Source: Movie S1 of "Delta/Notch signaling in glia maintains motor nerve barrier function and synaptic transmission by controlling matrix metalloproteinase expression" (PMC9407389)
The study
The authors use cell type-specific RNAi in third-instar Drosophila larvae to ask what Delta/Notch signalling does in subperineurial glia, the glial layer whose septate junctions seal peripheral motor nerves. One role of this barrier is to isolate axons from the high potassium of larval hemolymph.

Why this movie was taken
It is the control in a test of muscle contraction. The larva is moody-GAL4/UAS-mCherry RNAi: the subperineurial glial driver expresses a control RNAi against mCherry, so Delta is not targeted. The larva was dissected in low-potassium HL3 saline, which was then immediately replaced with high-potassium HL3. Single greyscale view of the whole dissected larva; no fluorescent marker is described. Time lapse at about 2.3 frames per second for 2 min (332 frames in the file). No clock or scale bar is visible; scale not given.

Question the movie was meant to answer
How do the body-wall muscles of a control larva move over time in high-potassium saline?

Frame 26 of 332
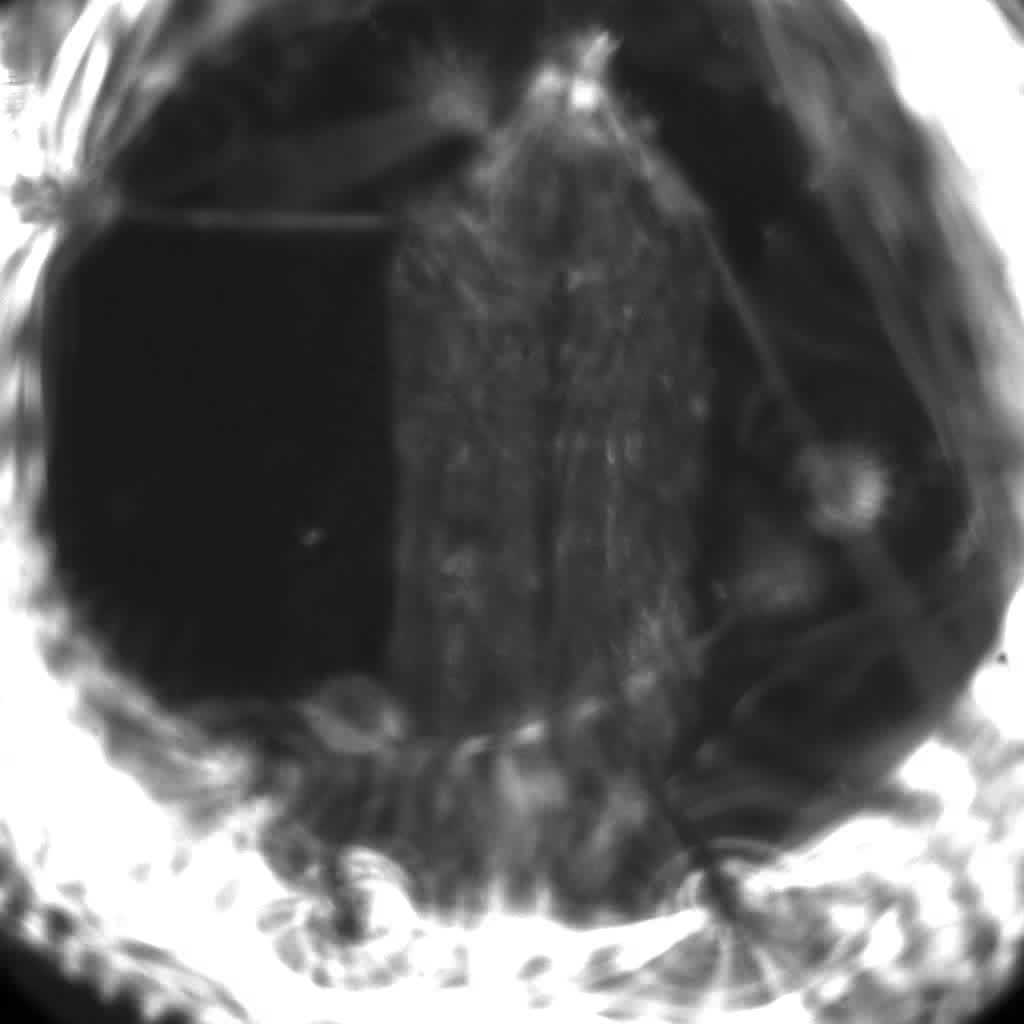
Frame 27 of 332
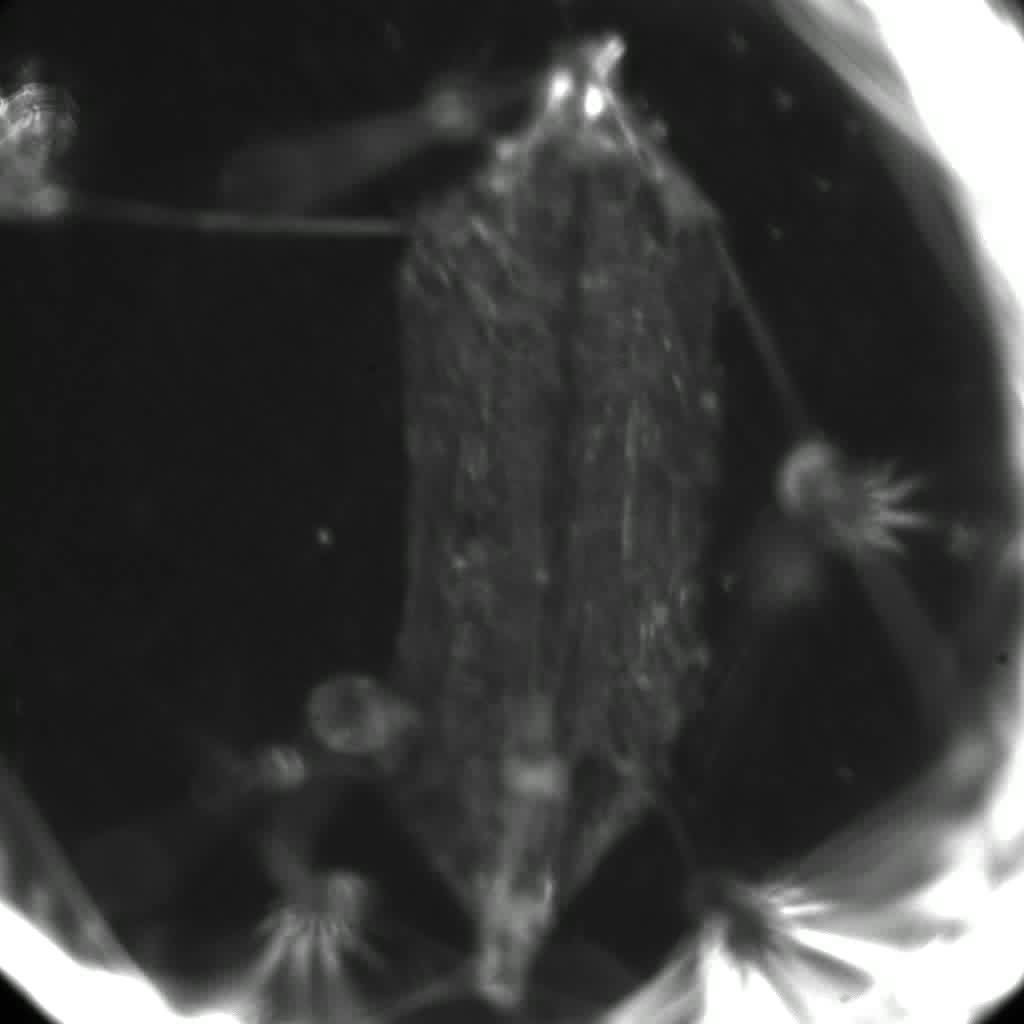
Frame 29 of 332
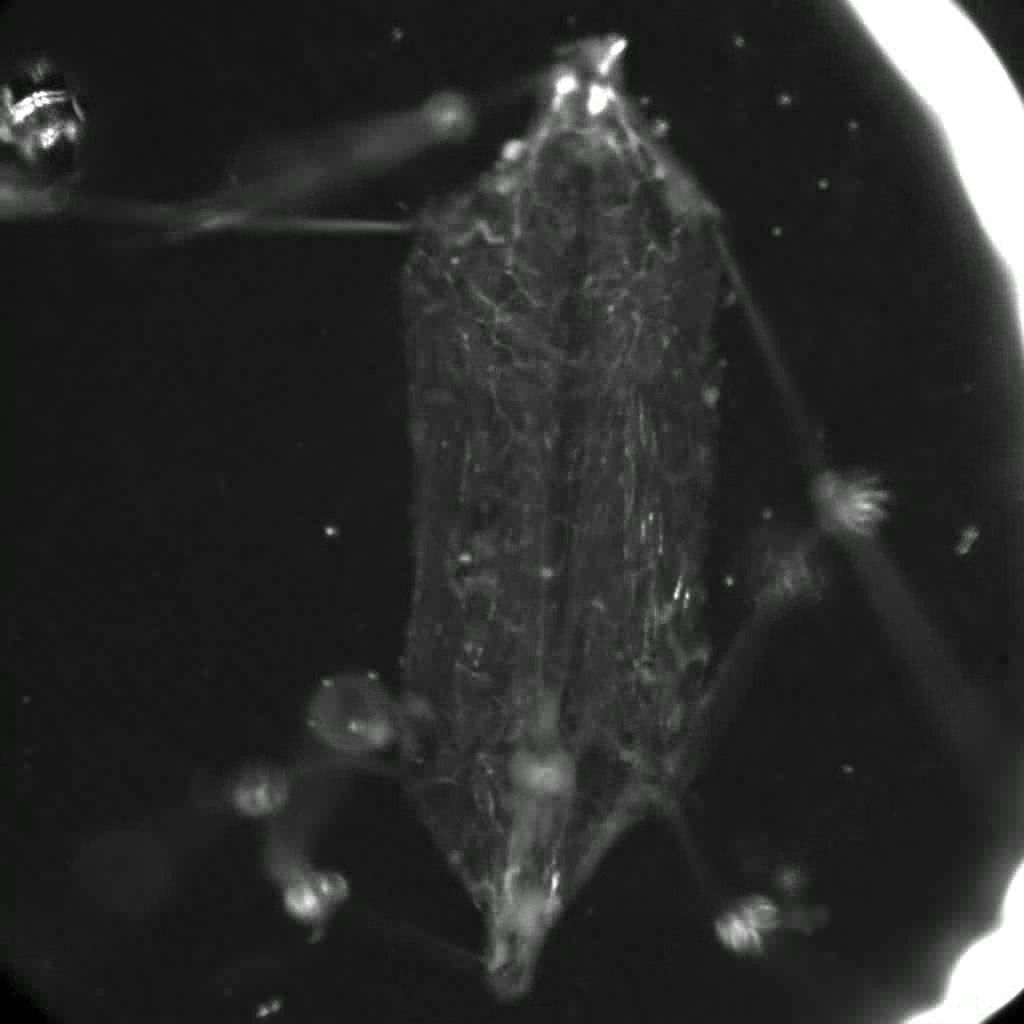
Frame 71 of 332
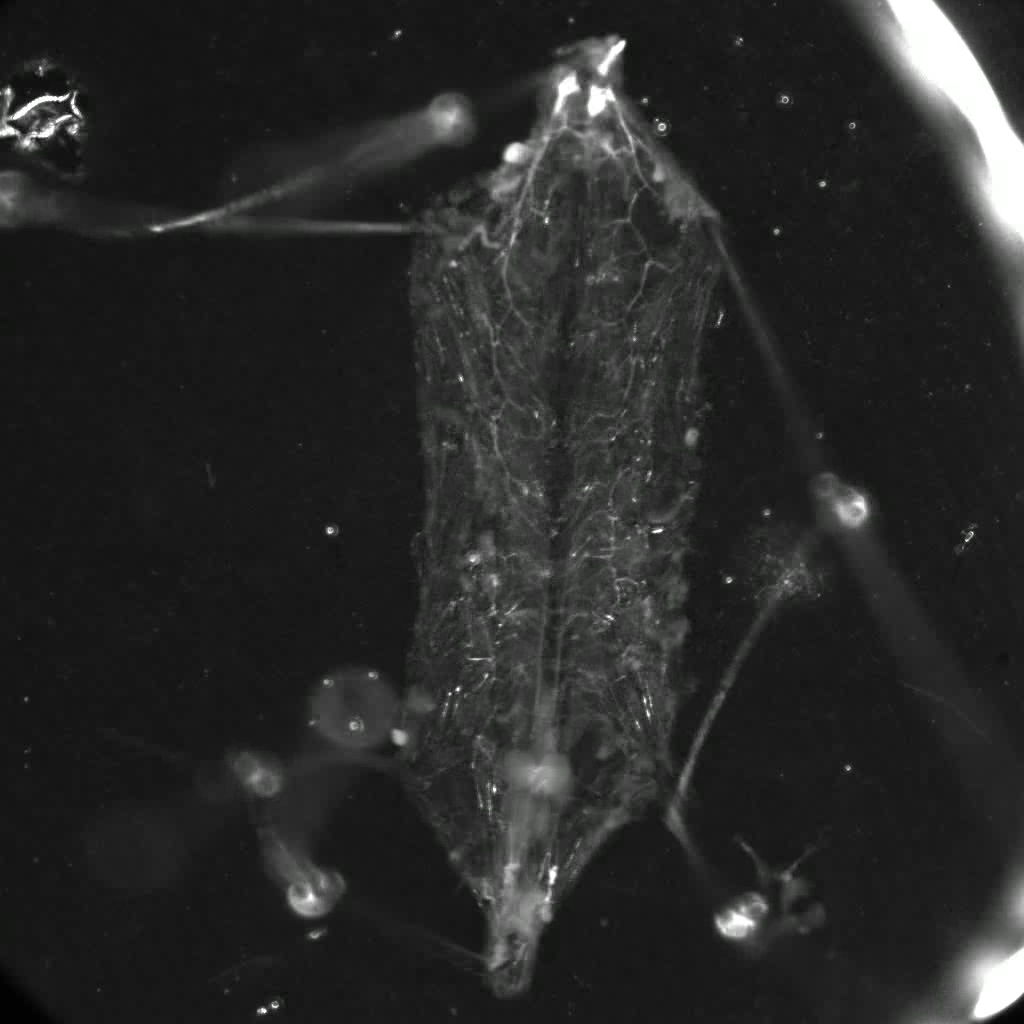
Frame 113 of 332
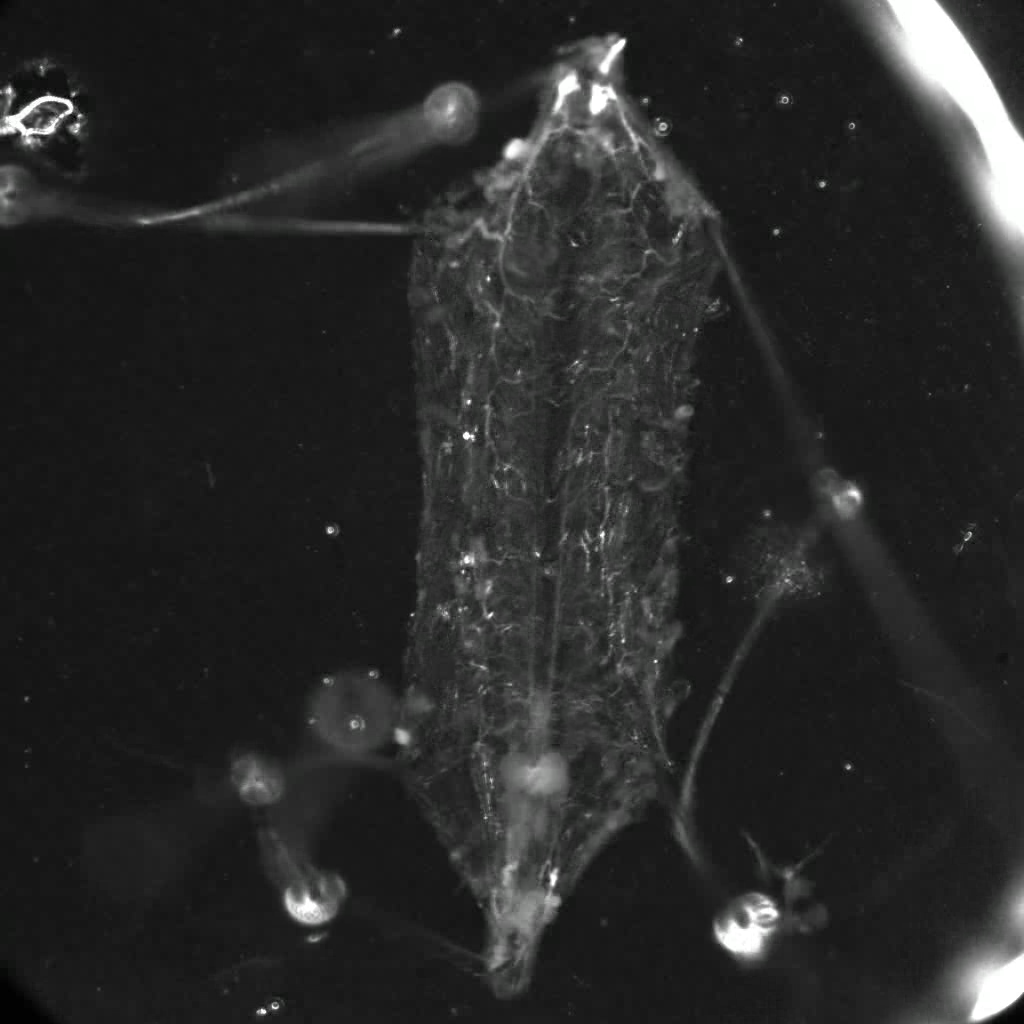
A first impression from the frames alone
Ordered contraction waves run in both directions while the bath is presumed high in potassium. Seen: two-sided zones of shortening travel headward (about frames 58-70 and 78-85), then tailward (about 95-110), while the brain and outside specks stay put. Known: subperineurial glia seal the CNS as well as the peripheral nerves, and isolated larval CNSs make waves in both directions. Inference: ordered propagation needs a working central circuit as well as conducting axons, so the movement probably reports the seal around the brain and nerve cord together with the nerve seal. The assay would then not isolate the peripheral barrier. Potassium diffusing unevenly could give one front, but hardly a reversal.

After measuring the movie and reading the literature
Crawling-like waves persist in high-potassium bath
One opened control fly larva, filmed in saline stated to be rich in potassium, sent two-sided contraction waves toward the head and then toward the tail; this suggests, but without a cut-nerve test does not prove, that its central nervous system was still driving the muscles.

The decisive tests are missing: no movie has cut nerves or a removed brain, tissue potassium was not measured, and there is no usable low-potassium baseline. What follows is therefore an observation in one larva with an inferred cause.

The control larva, opened and flooded with saline stated to hold 90 mM KCl, neither seizes nor falls silent. With the head at the bottom of the picture, a zone of shortening travels headward at frames 57-73 at 13 pixels per frame on both sides, again, faster and more weakly, at 79-88, and tailward at 95-113 at about 24 pixels per frame. Landmark tracking, a separate method, shows the same movement. All three events the first reader named are there; a fourth that I tried is not significant.

Scans with no chosen windows are mixed. Coarse windows find none of these events, 0 of 15. Sliding windows find the first headward wave at every setting and the tailward one only with the shorter window. One direction index that I used at first also fires in the nearly still Delta knockdown and is withdrawn.

Repetition is weaker than the waves themselves. Two-sided movement occurs in two of three other larvae. In chosen windows the mmp1-heterozygous control is significant on both sides in one of five (tailward), and the mmp1-heterozygous knockdown in two of four (headward). Signs alternate in the scans, so reversal is clear only in the main movie. The Delta knockdown moves about a tenth as much.

Larval nervous systems make slow waves in both directions when isolated or semi-intact, and the brain is in place in all four preparations. A central origin is the likeliest cause, but a direct potassium effect on muscle could explain some slow early fronts.

Does the assay then fail to isolate the nerve seal? The authors asked this. Removing one copy of mmp1 reseals nerves but not the cord, and contraction speed returns, so they conclude the defect is mainly peripheral. The movie of that genotype shows movement on both sides, in line with them. Their dye test is a poor stand-in for two minutes of potassium. Synaptic currents are also halved by Delta knockdown and recover with mmp1, so weak transmission is a further explanation for the still larva.

The paper plots only mean speed (Fig S7). What remains new is small: a known motor pattern, seen in one control larva in an unusual bath. Scoring wave order, with nerves cut as control, would make it a test.

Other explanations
1. Weak neuromuscular transmission rather than a leaky central seal explains S2: evoked currents are about halved in Delta RNAi and near control in mmp1 het (Fig 4G, 4K). About 35% as a contributor; it concerns S2, not the S1 waves.
2. Incomplete exchange, so tissue potassium was below 90 mM: about 20%, compatible with the best explanation. Fluid is visibly withdrawn and refilled (frames 6-27), but not measured.
3. Potassium front or direct depolarisation of muscle: about 10%. For: boutons and muscle lie outside the seal; slow early headward fronts in S3 (70-92) and S4 (60-92) after exchange, which includes one of S4's two significant windows. Against: reversal in S1, left-right timing, later recurrence.
4. Myogenic or mechanical spread: about 5%; needs nerve-cut data.
5. Alternating shortening at two body ends mistaken for travel: about 10% in S1, where the centroid moves through intermediate positions on both sides; much likelier in S3 and S4.
6. Optical artefact or passive recoil: under 3%.

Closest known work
PMC4637366 (opened, passages), nearest: isolated larval CNS makes forward and backward motor waves; semi-intact preparations slow, without forward bias. Same: two directions, bilateral. Differs: 5 mM KCl, no barrier challenge.
PMC3628981 (opened, passages): semi-intact larvae, P-to-A and A-to-P contraction waves in 5 mM KCl. Same: body-wall waves. Differs: normal potassium.
PMC3362601 (opened, passages): the seal ends before the first bouton. Structure only.
PMC9407389 (source, opened): same movies, scored as speed.
PMC8390003, PMC7479103: listed, not opened. Classic gliotactin and neurexin potassium papers: recalled, not found in the open search.
Left as new: only that such waves are visible in one control larva in saline stated to hold 90 mM KCl.

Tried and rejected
Direction index: passes in 6 of 12 windows of S2, so not specific. Coarse scan: 0 of 15 in S1, 1 of 17 in S3, 4 of 17 in S4 with the absolute threshold; S2 0 of 14, and 1 of 14 when rescaled. Sliding scan: S1 supported, with a spurious straddling hit; S3 and S4 alternate in sign; S4 headward familywise p 0.003-0.076 depending on setting. Not significant on both sides: S1 150-170; S3 70-92, 190-204, 246-260, 320-338; S4 128-150, 288-312. Frames 1-24 unusable as baseline. Segment pitch too weak to convert speed to segments. No duplicate frames. Dropped from my first report: the direction index as confirmation, tailward waves in S4, and bidirectional repetition in S3.

